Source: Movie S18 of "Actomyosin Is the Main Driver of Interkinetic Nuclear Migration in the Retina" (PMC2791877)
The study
Nuclei of dividing progenitor cells in the embryonic retinal neuroepithelium change position between the apical and basal sides of the tissue during the cell cycle. The authors film these nuclei in living zebrafish embryos and test which parts of the cytoskeleton (microtubules, actin, and their motor proteins) matter, using drugs, morpholinos and altered proteins.

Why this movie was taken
It is one of the drug tests. The embryo is in 25 mM BDM, an inhibitor of MyosinII ATPase activity, added to the medium and not removed. Companion movies show a control and a Blebbistatin-treated embryo. Nuclei are labelled with H2B-RFP (shown in grey); two individual nuclei are pseudocoloured red and yellow so they can be followed. Single panel, confocal time-lapse, starting at 32 hours postfertilization. Frames are 30 min apart; the caption says 8 h are covered, but the printed clock runs from about 3:05 to 12:05 (h:min). No scale bar is visible, and no label marks the apical or basal side.

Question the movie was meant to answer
How do the positions of retinal nuclei behave over several hours when MyosinII is inhibited with BDM?

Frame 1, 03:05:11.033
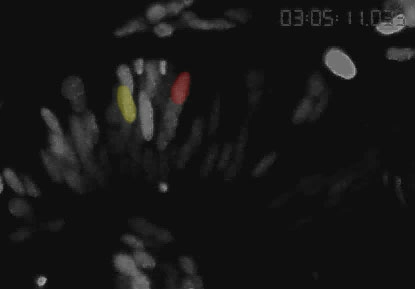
The retinal neuroepithelium is a single layer of tall, thin progenitor cells spanning the tissue from apical to basal surface, with their nuclei staggered at different depths. H2B-RFP marks the chromatin, so the cell bodies, actin and myosin are unseen. In untreated retina, nuclei drift through the depth in G1 and S, then move quickly to the apical surface in G2 and divide there. Actomyosin contraction is one candidate force, perhaps squeezing the cell behind the nucleus. BDM tests this by blocking MyosinII ATPase, though it is not perfectly specific.

Here the epithelium still looks well ordered: elongated nuclei fan out radially, each apparently moulded by its narrow cell. Two compact, bright, parallel chromatin bars at the outer edge are probably sister chromosome sets in late anaphase, separating along the surface. If so, that edge is apical, and at least one cell has reached mitosis there; whether its nucleus arrived before the drug acted is unknown. The inner edge, facing what is probably the lens, would be basal. The two tracked nuclei are smooth, elongated and apparently in interphase, both in the apical half; one lies close to the apical edge, the other deeper, beneath a neighbouring nucleus. A single frame cannot show whether either is moving.

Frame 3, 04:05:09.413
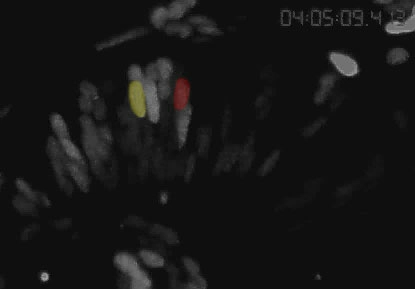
The cell caught in late anaphase appears to have finished dividing. Its two condensed chromatin bars are gone within half an hour, and rounder, dimmer nuclei lie at the apical edge where they were, probably daughters whose chromatin has decondensed. Mitotic exit is therefore probably still possible in BDM, although the link to these nuclei is inferred and cytokinesis, which also uses MyosinII, is not visible in a chromatin label.

The two tracked nuclei make little net progress. Both remain smooth, elongated and in the apical half; the one nearer the apical edge moves slightly basally, about as much as the tissue drifts, and the deeper one shifts apically and then partly back. The bright, unmarked nucleus between them moves apically by roughly a third of its length, so not every nucleus is stationary. Slow shifts like this could come from crowding by neighbours or residual motor activity. Without knowing cell-cycle phase, the tracked nuclei's near-stillness cannot yet be blamed on MyosinII loss: G1 or S nuclei might also travel little in an hour.

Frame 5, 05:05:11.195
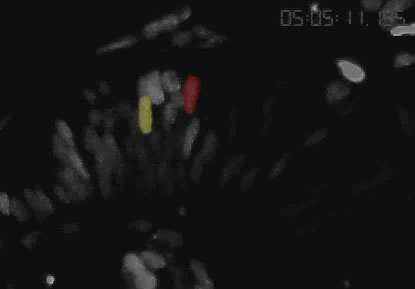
The retinal nuclei are still shifting slowly in BDM, and neighbours in the same patch move in opposite directions. Once the tissue's drift is allowed for, the deeper tracked nucleus slips basally by roughly a quarter of its length, while the other moves slightly apically and now lies near the apical edge. Both stay smooth and elongated, with no sign of mitotic condensation.

The bright unmarked nucleus continues apically, by about half its length or more. It now crowds against a neighbour at the apical edge, just above the deeper tracked nucleus. That nucleus slid basally as this happened, so it may have been displaced passively; timing alone cannot prove it. Apical movement is therefore not abolished in every cell. Incomplete MyosinII inhibition, another motor or crowding could explain it.

Neither tracked nucleus makes the sustained, rapid run expected in G2, but their cell-cycle phase is unknown, so that absence is not yet evidence of a block.

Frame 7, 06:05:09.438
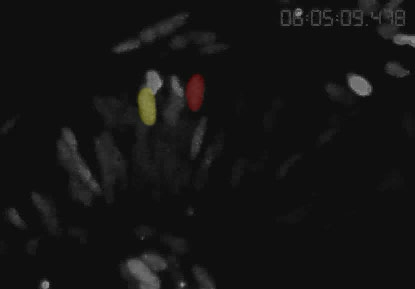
The bright nucleus that climbed to the apical edge now probably enters mitosis despite BDM. It turns lumpy by 05:35 and is a smaller, compact body at 06:05. This makes its slow apical climb the best candidate so far for a G2 migration that still succeeds. A second compact chromatin body, dimmer and bar-like, appears beside it at the edge at 06:05. The two could be sisters, but they differ in brightness and each is about half as long again as the anaphase sets seen at the start, so two neighbouring cells condensing is likelier. Loss of focus or a dying cell remains possible.

The deeper tracked nucleus reverses and moves apically by about a quarter of its length, mostly in the second half hour, recovering most of the ground it lost earlier. It advances into space freed by the condensing nucleus above, which fits neighbours pushing nuclei back and then letting them return. A slow active pull would look similar.

The other tracked nucleus stays close to the apical edge with almost no net movement. It has not condensed in three hours, so being near the apical surface does not by itself mean that division is imminent.

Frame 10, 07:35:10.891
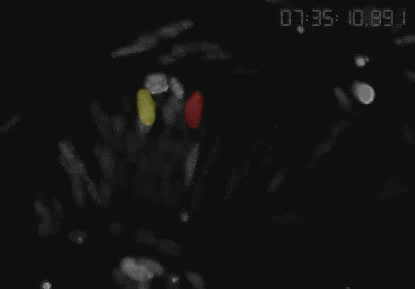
Two neighbouring cells at the apical edge are probably in mitosis despite BDM. In the first, above the deeper tracked nucleus, the lumpy chromatin narrows into a dense bar by 06:35, stays that way at 07:05, and is a broad, coarse disc by 07:35. The bar is about 1.6 times as long as the sister sets seen in the opening anaphase, and the disc is nearly as wide as the bar was long. That fits one whole metaphase plate, seen edge-on and then turned toward us. The second cell's compact chromatin tilts, shows as a rounder, dimmer profile at 07:05, and is a narrow bar again at 07:35, as a turning plate would be. An overlapping nucleus could also produce that dim profile. Neither cell shows separated sister sets, although normal mitosis in this tissue takes about half an hour [PMC3814721].

The deeper tracked nucleus briefly becomes shorter and wider, then re-elongates with little net movement, consistent with crowding. The other moves basally by a third to a half of its length, mostly in the last half hour, after tilting beside the second mitotic cell, which may have pushed it. It leaves the apical edge without visibly dividing. An unmarked nucleus below it also shifts basally, mostly earlier, so basal displacement continues in BDM.

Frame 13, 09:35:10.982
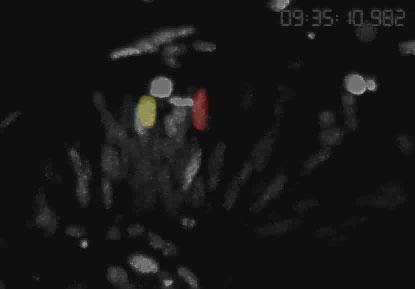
Two apical progenitors now appear stalled in mitosis, while the tracked nuclei remain in interphase. Beside the coarse chromatin disc, the second cell's dense bar swings through more than a right angle over two hours, from tilted through near-upright to parallel with the apical surface, without visible sister separation. This fits a metaphase plate seen edge-on while its spindle rotates. Compact chromatin was first seen in both places at 06:05, three and a half hours ago, whereas mitosis in control zebrafish retina averages about 29 min [PMC3814721]. Chromosome segregation does not normally need MyosinII, so a delay could reflect failed rounding or spindle anchoring, or an off-target effect: BDM also inhibits mitochondrial respiration in heart cells [PMC4760411]. The one-hour gap before 09:05 leaves continuity uncertain, and a brief exit and replacement cannot be excluded.

The disc stays compact and rounds up, which argues against decondensing daughters. Its width still nearly matches the length of the earlier bar, so a plate seen face-on fits, although a pyknotic nucleus remains possible. Its smooth look at 09:35 is largely saturation in a brighter image.

The deeper tracked nucleus shows almost no net movement and shortens beneath the disc; the other barely shifts and narrows. After 6.5 hours neither has made a rapid apical run, which fits impaired migration but cannot exclude a cell-cycle delay.

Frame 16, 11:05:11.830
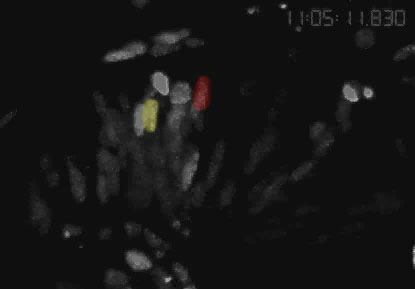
The second mitotic cell has either left mitosis or turned its plate toward us. Its dense bar disappears within half an hour, and a rounder, dimmer body occupies the spot through 11:05. Decondensing chromatin would look like this, and with only one new nucleus evident that could mean exit without segregation, or a sister out of focus. But the new body is about as wide as the bar was long, as a plate seen face-on would be, and the same cell already showed a dim, round profile at 07:05 before looking like a bar again. Exit is therefore not established.

The neighbouring compact body stays bright, narrows and tilts while keeping its length, reversing the earlier change from bar to disc. A plate swinging back toward edge-on fits, five hours after it first condensed; a tumbling pyknotic nucleus could look the same.

The tracked nucleus beside the new round body climbs gradually, by about 40% of its length over 90 minutes, back to the apical edge. It shortens but does not condense, so apical movement persists in BDM without a rapid run. The deeper tracked nucleus narrows with little net movement, even as space opens above it, so available room alone does not draw it apically.

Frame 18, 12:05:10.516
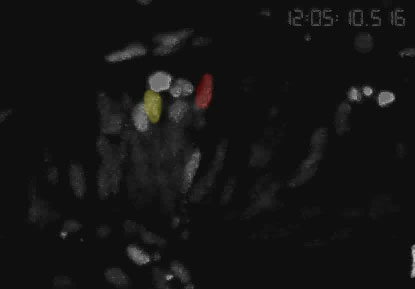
The deeper tracked nucleus climbs apically by about a quarter of its length, mostly in the second half hour, and ends against the bright compact body while its neighbour stays behind. Apical displacement therefore still occurs in BDM, but late and slowly; the other tracked nucleus barely moves. After nine hours neither has visibly divided or made a rapid run, which fits impaired migration, although slowed cell-cycle entry or general toxicity could do the same.

The compact body broadens again into a bright, round shape within half an hour. This second swing from narrow to broad, at nearly constant length, fits one condensed plate turning face-on again, still undivided about six hours after it formed. A tumbling dead nucleus remains possible.

The round body beside it has a mottled rim at 11:35 and by 12:05 splits into two bright-rimmed lobes lying side by side. This could be late segregation into small daughters, a misshapen nucleus after faulty mitotic exit, or early apoptotic fragmentation. Further along the apical edge, one compact bright body shrinks to about a quarter of its area in the last half hour as another comes in from beyond the field. Shrinkage of that kind suggests dying cells more than stalled mitoses.

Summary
Retinal progenitors span the neuroepithelium, and in untreated tissue their nuclei drift during G1 and S, then move rapidly to the apical surface in G2 to divide. MyosinII contraction is one candidate force, and BDM should weaken it. At 03:05 one cell was probably in late anaphase at the apical edge, and its condensed chromatin was gone by 03:35. Both tracked nuclei stayed in the apical half, smooth and uncondensed, until 12:05. The deeper one slid basally by 05:05, recovered by 06:05, stalled, then climbed about a quarter of its length after 11:05. The other moved basally by a third to a half of its length before 07:35 and regained the apical edge between 09:35 and 11:05. Between them, an unmarked nucleus climbed nearly its own length over two hours, reached the apical edge by about 05:05 and condensed by 06:05. It then alternated between bar and disc until 12:05, as a turning, undivided metaphase plate would. A neighbour also held compact chromatin from 06:05, became a bar at 07:35 to 09:35, then a round, dimmer body that was two-lobed at 12:05. The tissue kept its radial order.

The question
With BDM present, the tracked nuclei wander slowly in both directions, by less than half a nuclear length at a time, and end near their starting depths. Neither makes a rapid, sustained apical run or visibly divides in nine hours (compare 03:05, 07:35 and 12:05). Apical migration is slowed rather than abolished: the unmarked nucleus climbs steadily and then condenses, but covers at most about a third of its length in any half hour. In the companion controls, by contrast, one nucleus covers about 1.9 lengths in 22 min and another about 1.7 lengths in 30 min before rounding to divide. In the Blebbistatin movie the two tracked nuclei hardly change depth relative to their neighbours, which supports a MyosinII role. The answer is still partial: only two nuclei are tracked here, both already apical and of unknown cell-cycle phase, and BDM has other targets, including mitochondrial respiration in heart cells [PMC4760411].

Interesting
1. Mitosis is probably delayed or arrested. Condensed, plate-like chromatin persists for about six hours in one cell and at least three and a half in its neighbour, with gaps in the record, against about 29 min in control zebrafish retina [PMC3814721]. A companion movie of BDM with MRLC2-GFP also shows condensed figures at the apical edge for hours, alternating between ring and bar. Confidence is moderate for delay, low for outcome. Test: membrane and centrosome labels in full z-stacks, comparing BDM with Blebbistatin.

2. Neighbours may push nuclei passively. The deeper tracked nucleus slid basally as another crowded above it and rose when that nucleus condensed, but it stayed put when space opened by 11:05. Confidence is low to moderate. Test: ablate one neighbour, or correlate neighbouring displacements across many nuclei.

3. Prolonged BDM may kill cells. Further along the apical edge, a bright oval nucleus shrinks to about half its area by 07:35, and three compact bodies lie together at 12:05, probably pyknotic fragments. In the companion BDM movie a lumpy nucleus breaks into round, bright bodies that last for hours. Confidence is moderate. Test: image active caspase-3 and phospho-histone H3, then wash out the drug to see whether migration and division recover.

